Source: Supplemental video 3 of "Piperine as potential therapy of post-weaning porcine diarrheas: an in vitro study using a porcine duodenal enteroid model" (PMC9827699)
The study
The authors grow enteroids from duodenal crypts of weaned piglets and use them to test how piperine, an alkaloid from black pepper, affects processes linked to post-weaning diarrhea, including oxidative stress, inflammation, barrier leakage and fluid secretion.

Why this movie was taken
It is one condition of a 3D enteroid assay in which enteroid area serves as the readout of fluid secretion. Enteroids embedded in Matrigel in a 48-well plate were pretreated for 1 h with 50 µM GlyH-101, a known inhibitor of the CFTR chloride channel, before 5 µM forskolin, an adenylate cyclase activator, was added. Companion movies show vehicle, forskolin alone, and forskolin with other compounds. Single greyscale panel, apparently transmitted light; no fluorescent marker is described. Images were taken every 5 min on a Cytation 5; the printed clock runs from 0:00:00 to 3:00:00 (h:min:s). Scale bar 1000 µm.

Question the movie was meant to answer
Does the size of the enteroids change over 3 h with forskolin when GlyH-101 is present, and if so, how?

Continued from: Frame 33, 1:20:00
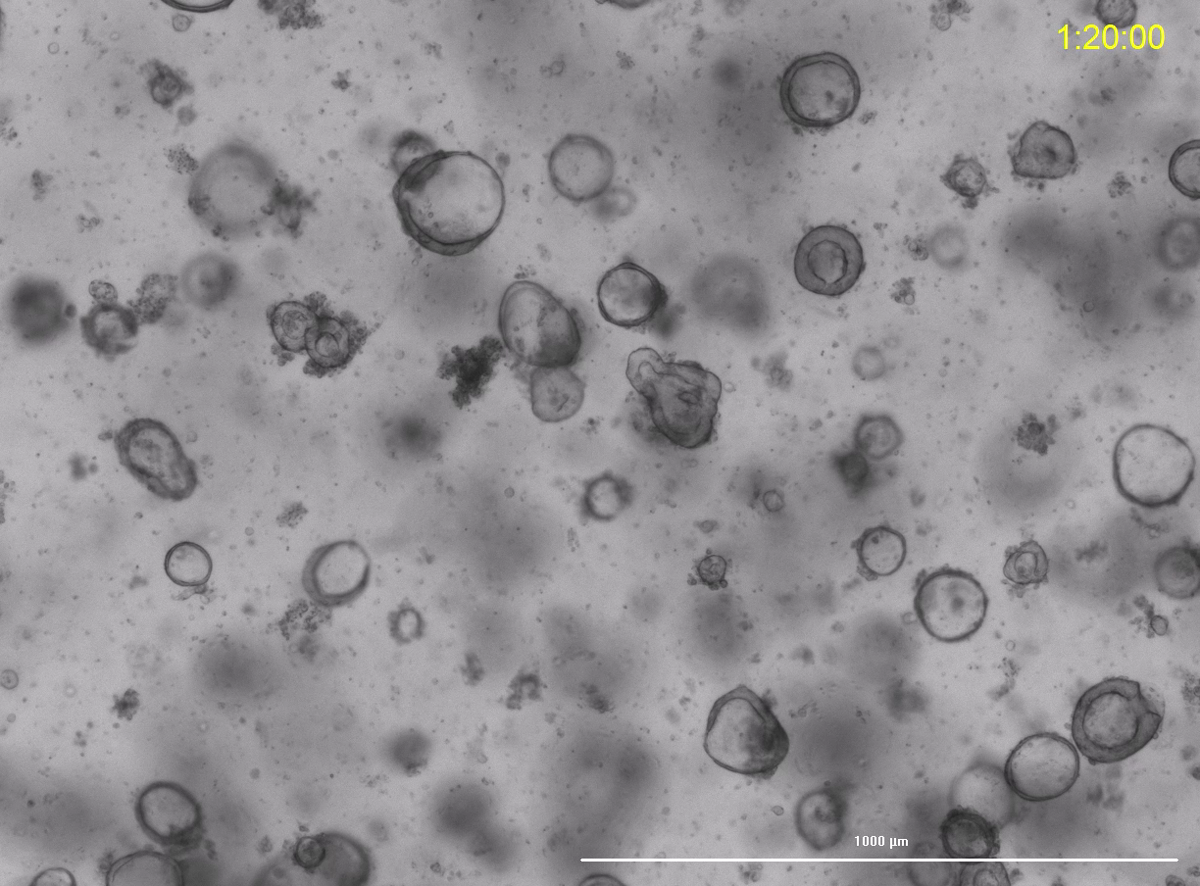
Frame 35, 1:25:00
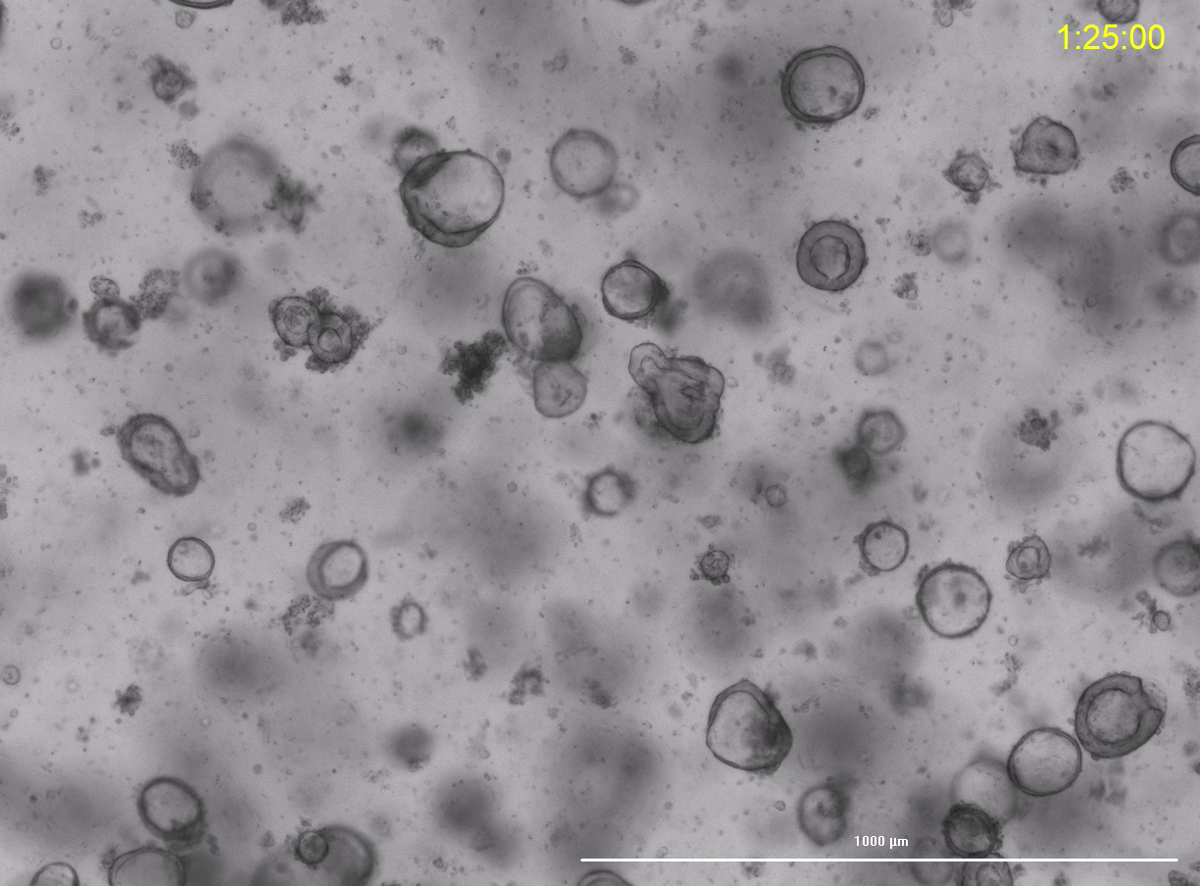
Pressure has now dropped in the best-filled enteroid. The thick-walled one at upper left shrinks from about 184 to 172 µm, losing roughly a fifth of its volume if near-spherical, and the lower edge of its lumen turns thick and angular. Those cells are probably recoiling as luminal pressure falls. The loss is partial, so a small tear or junction leak that limits itself seems likelier than collapse. Absorption is unlikely to reverse this quickly in one enteroid while neighbours fill.

The cyst with a crescent of thick wall also falls from about 112 to 102 µm, its wall thickening around a smaller lumen, and the cyst above the lobed enteroid shrinks slightly.

Secretion persists elsewhere: a smooth cyst near the upper-left enteroid widens from about 109 to 114 µm. The uppermost enteroid has regained a few micrometres since its 1:15 drop, modest support for resealing in that case. Forskolin-driven secretion therefore still outlasts some wall failures despite GlyH-101.

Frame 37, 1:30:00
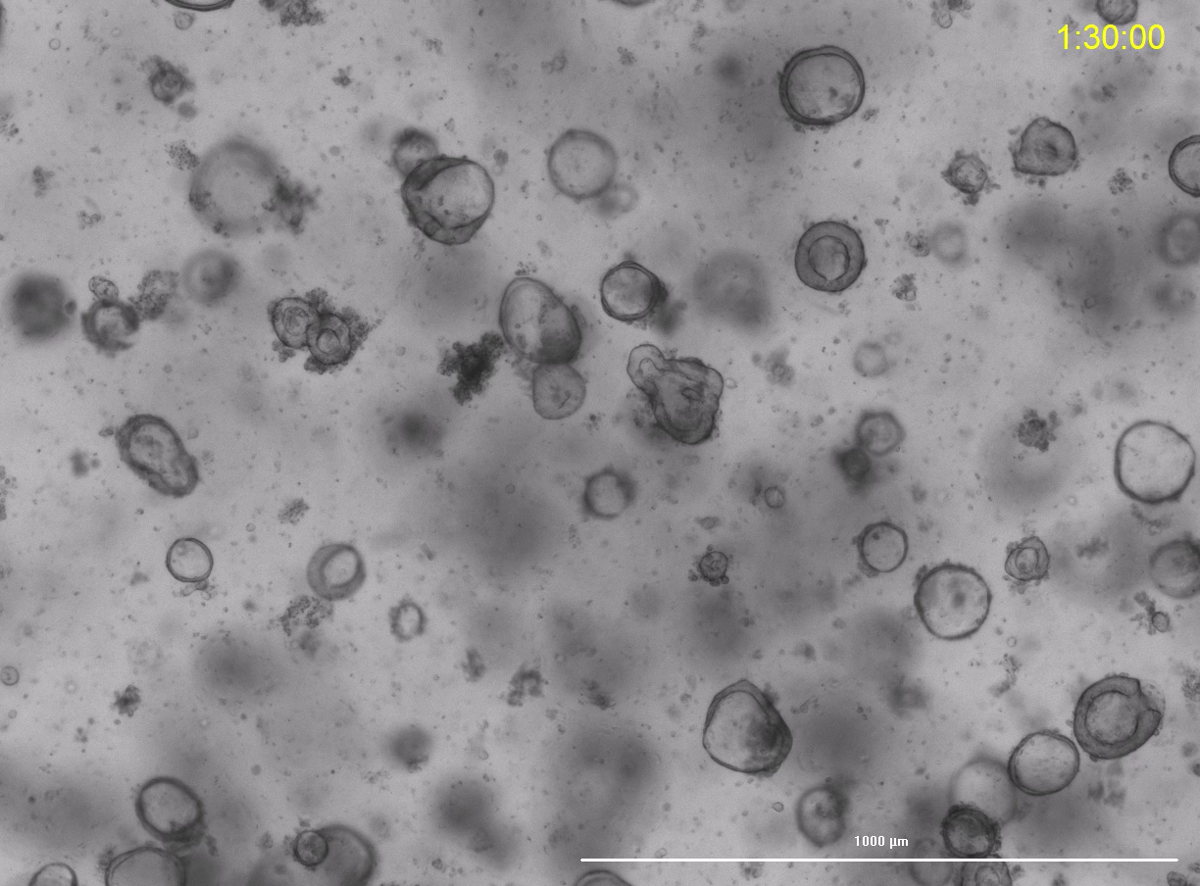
The enteroid at upper left is still losing fluid, now faster, so its leak has stayed open. It shrinks from about 172 to 155 µm, losing roughly another quarter of its volume if near-spherical, while its wall thickens and folds around the smaller lumen. Elastic recoil of the stretched cells, perhaps with the surrounding Matrigel, probably drives the fluid out. About 35 minutes of swelling has been undone in ten, so my 1:25 suggestion of a self-limiting leak now looks wrong.

The uppermost enteroid does the opposite, widening slightly again to about 143 µm. A steady refill after its sharp 1:15 drop strengthens the case that it resealed and still secretes. The angular enteroid with a dark mass on one side also widens a little, from about 142 to 147 µm. Secretion therefore continues despite GlyH-101, probably at a modest rate, while the round thick-walled and lobed enteroids remain nearly unchanged.

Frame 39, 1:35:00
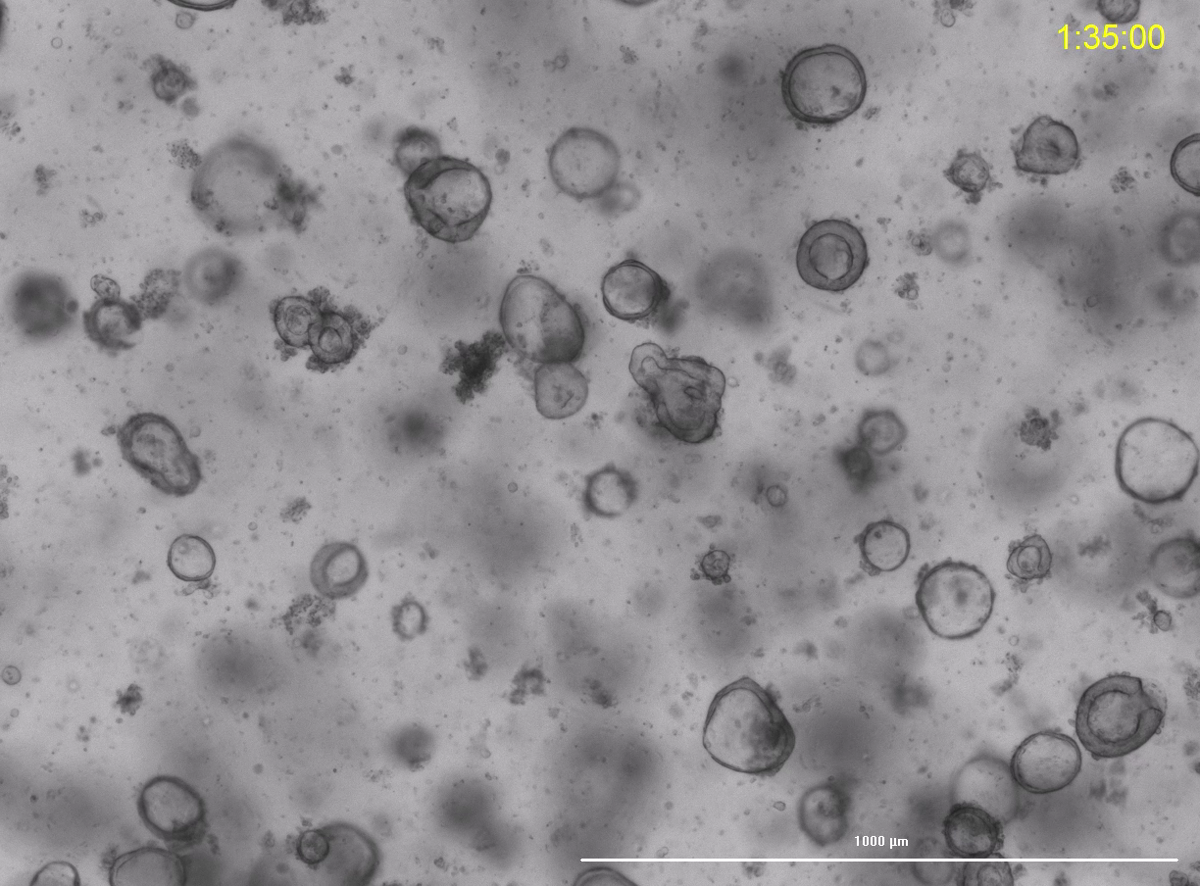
The leaking enteroid at upper left is still draining, but more slowly. It narrows from about 155 to 147 µm, losing roughly 15% of its volume if near-spherical, compared with about a quarter in the previous five minutes. Its thick wall now folds into an angular lumen. Since 1:20 it has lost about half its volume, so the stretched epithelium has probably recoiled enough that little pressure remains to drive fluid out. A narrowing leak could slow it too, and outline alone cannot separate these.

Secretion adds little elsewhere. The angular enteroid with the dark mass widens by perhaps 4 µm and the oval enteroid just left of the lobed one broadens slightly, near the limit of measurement, while most smooth cysts hold their size. The uppermost enteroid pauses at about 142 µm, so its refill is not as steady as I implied at 1:30. Residual secretion under GlyH-101 now seems close to balanced by leak, absorption or wall tension in many enteroids.

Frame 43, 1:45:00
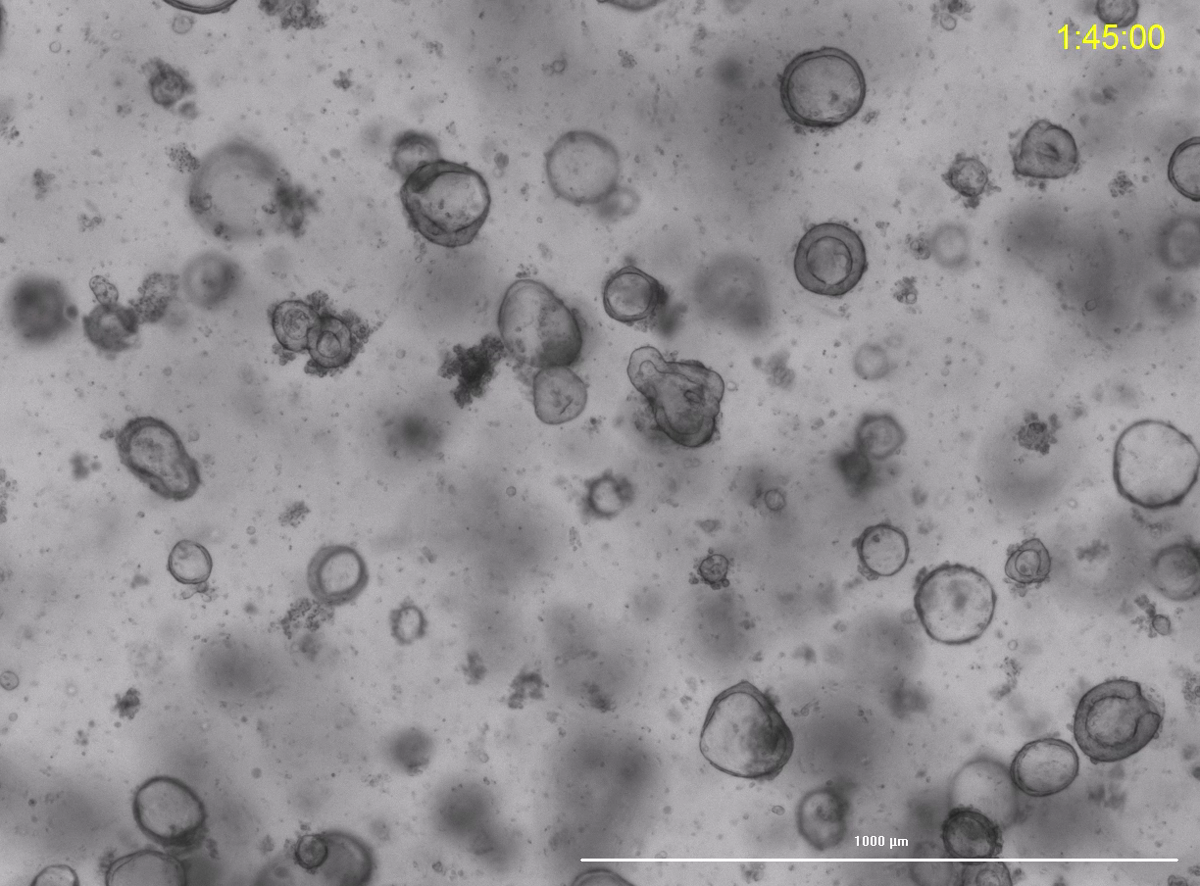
The upper-left enteroid has stopped draining and may be starting to refill. Its width goes from about 145 to 150 µm, close to measurement error, but its angular lumen has rounded, as expected if pressure is returning. Its leak therefore probably narrowed or closed, and did not simply run out of driving pressure.

Other epithelia now lose fluid. The cyst above the lobed enteroid narrows from about 102 to 93 µm, all by 1:40, its wall thickening, and then holds. Such a short loss suggests a brief leak. A small cyst below the lobed enteroid contracts too, and the one at far left loses much of its clear lumen.

Secretion still outpaces loss in some neighbours: the lower-left cyst widens from about 110 to 119 µm and a smooth one at lower right from about 130 to 136 µm, while the cyst with the crescent of thick wall, which had lost fluid earlier, regains a few micrometres. My 1:35 "balance" describes the population average better than individual enteroids, which cycle between filling and release despite GlyH-101.

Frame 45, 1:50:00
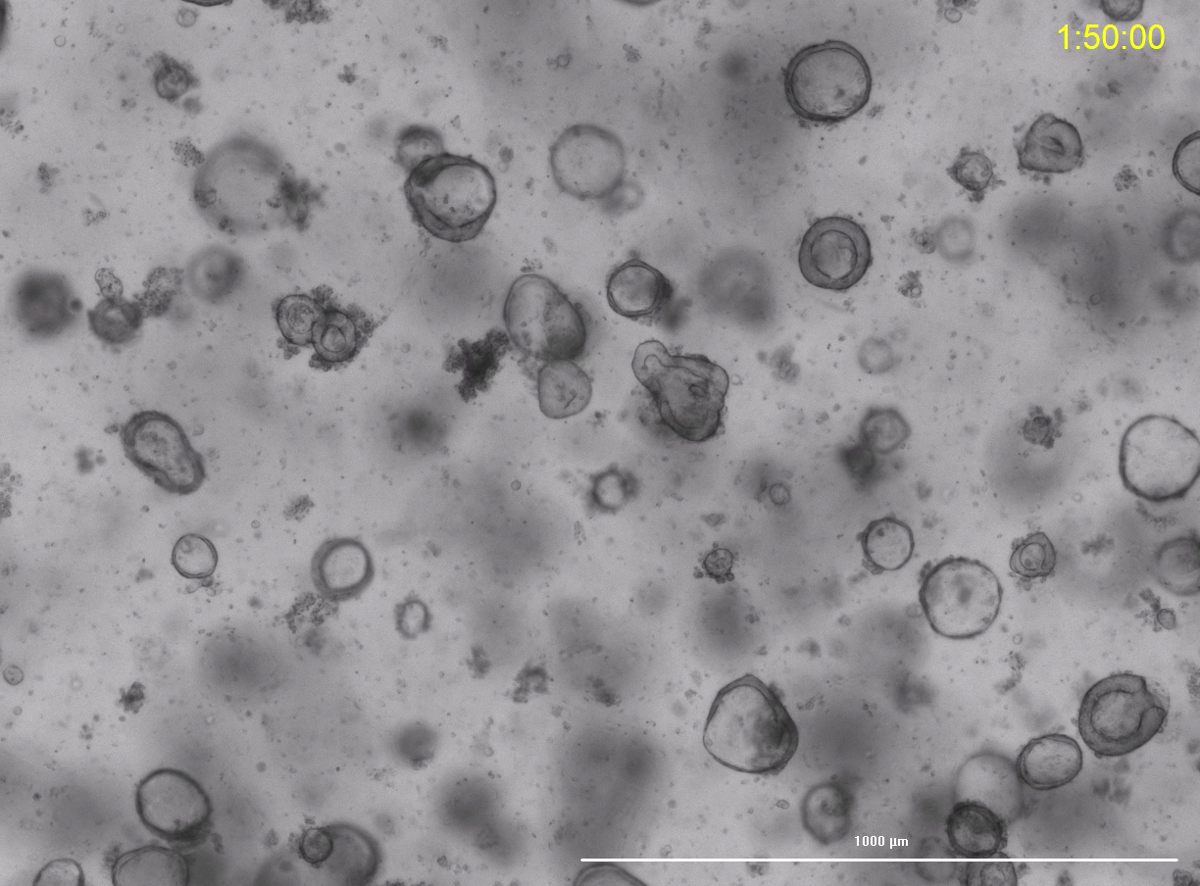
Most enteroids are close to fluid balance over these five minutes, with slow filling in a few and no new abrupt release that I can measure. The upper-left enteroid holds near 150 µm with its lumen still open. This supports its leak having narrowed or closed, but the refilling I suggested at 1:45 remains unproven.

The clearest gains build on earlier ones. The smooth cyst near the upper-left enteroid is now about 126 µm, against 114 µm at 1:25. Its rim has moved outward by only about 1.2 µm per five minutes, slower than the 3 µm I measured in another cyst at 0:35. Secretion therefore persists here despite GlyH-101, with a modest net gain; weaker chloride exit, greater leak or wall resistance could each explain the pace.

The small cyst beside the large oval one is losing fluid for a second time. After refilling to about 122 µm by 1:20, it has slid from about 115 µm at 1:40 to 104 µm, and its wall thickens and creases. This decline is slower than its 0:55 drop, so a small leak, or absorption outrunning weak secretion, could cause it.

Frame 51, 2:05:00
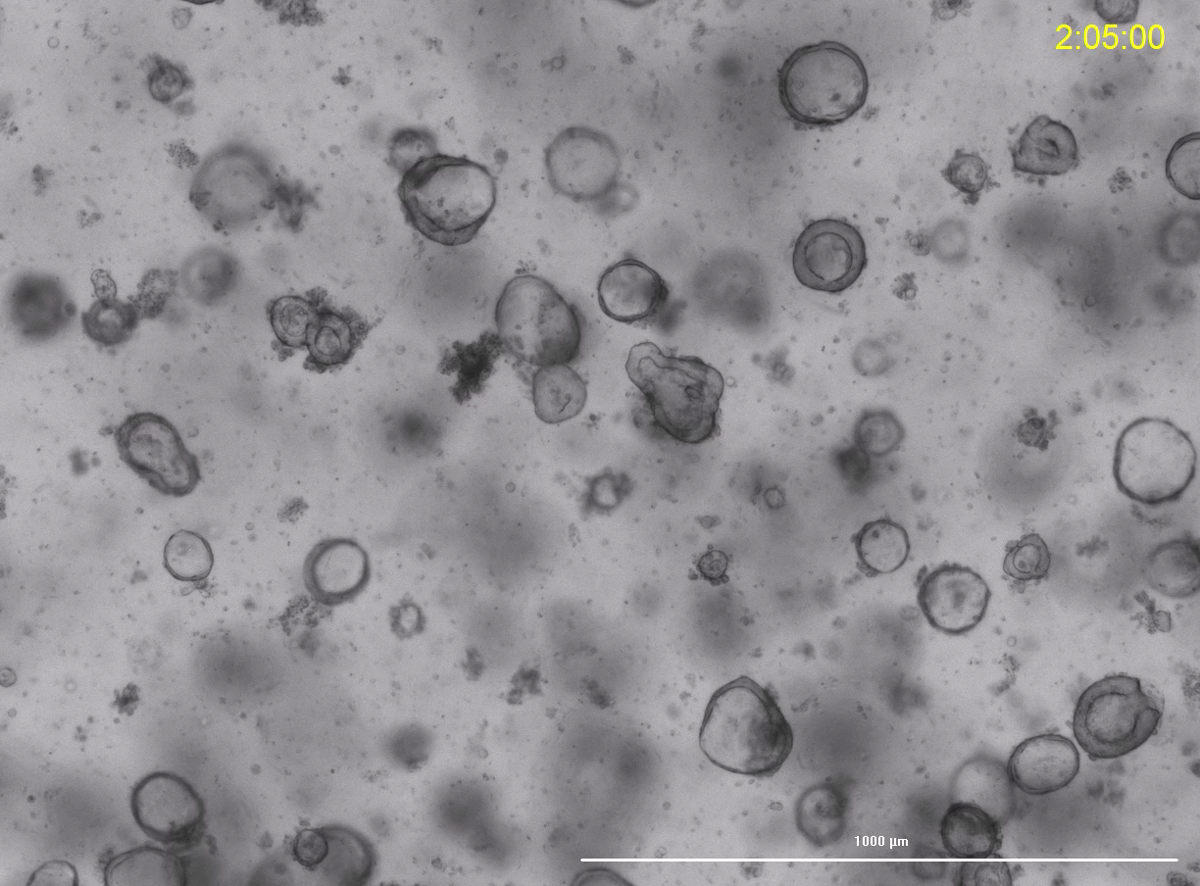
The enteroids still secrete, and several that had leaked are refilling, so these walls can reseal. The upper-left one widens from about 150 to 161 µm, in small steps, as its thin side bulges around a wider lumen; this supports the refill I left unproven at 1:50. The uppermost one reaches about 149 µm, and the cyst with the crescent of thick wall and the one above the lobed enteroid each widen by roughly 7–8 µm. Junctions probably reformed, or neighbouring cells closed the gap, after pressure fell.

One wall fails meanwhile: the smooth cyst at lower right drops from about 137 to 118 µm, mostly between 1:55 and 2:00, losing about a third of its volume while its rim thickens. Its neighbours fill, so a local leak fits better than a late GlyH-101 effect.

The small cyst beside the large oval one bottoms out near 99 µm at 1:55, then refills to about 112 µm, its second recovery. Mean area therefore mixes secretion with repair.

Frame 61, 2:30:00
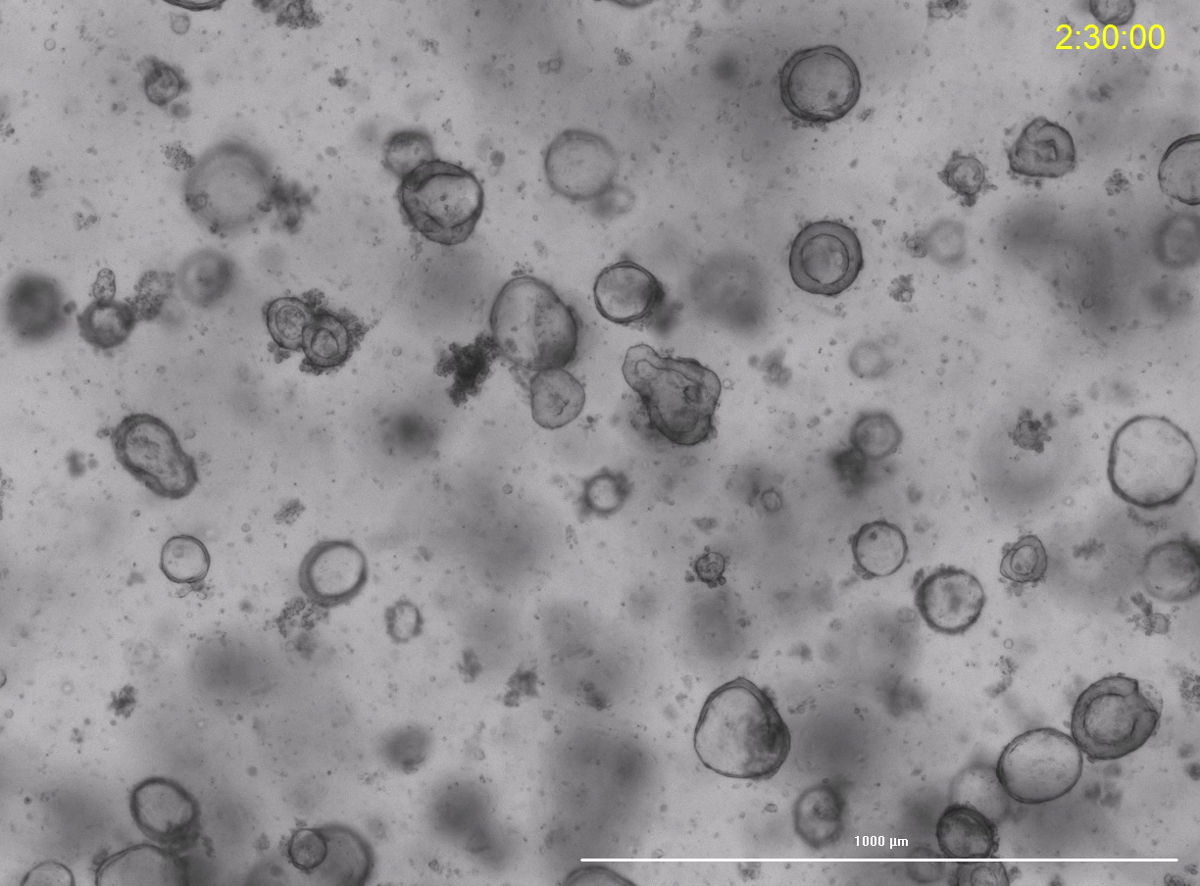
The enteroids keep cycling between filling and release, and one refill shows that secretion is still strong. The small cyst beside the large oval one re-expands steadily from about 112 to 137 µm, becomes rounder and thins its rim. That nearly doubles its volume, so its wall must have sealed well. Its rim moves out about 2.5 µm per five minutes, close to the 3 µm I measured at 0:35, so slower growth elsewhere probably owes more to leak or wall tension than to fading chloride exit. The thin-walled cyst at the right also leaves its plateau, widening from about 135 to 149 µm.

Repair does not always last. The smooth lower-right cyst, which failed near 2:00, regains only about 118 to 127 µm by 2:25, then drops to about 113 µm by 2:30, losing roughly 30% of its volume. The upper-left enteroid falls from about 161 to 139 µm, mostly before 2:20, its thick wall folding again; the uppermost drops later, from about 149 to 135 µm. All had refilled after earlier losses, so rebuilt junctions may give way again under pressure. The lower-left cyst also loses about a quarter of its volume by 2:25. The lobed and round thick-walled enteroids remain nearly unchanged.

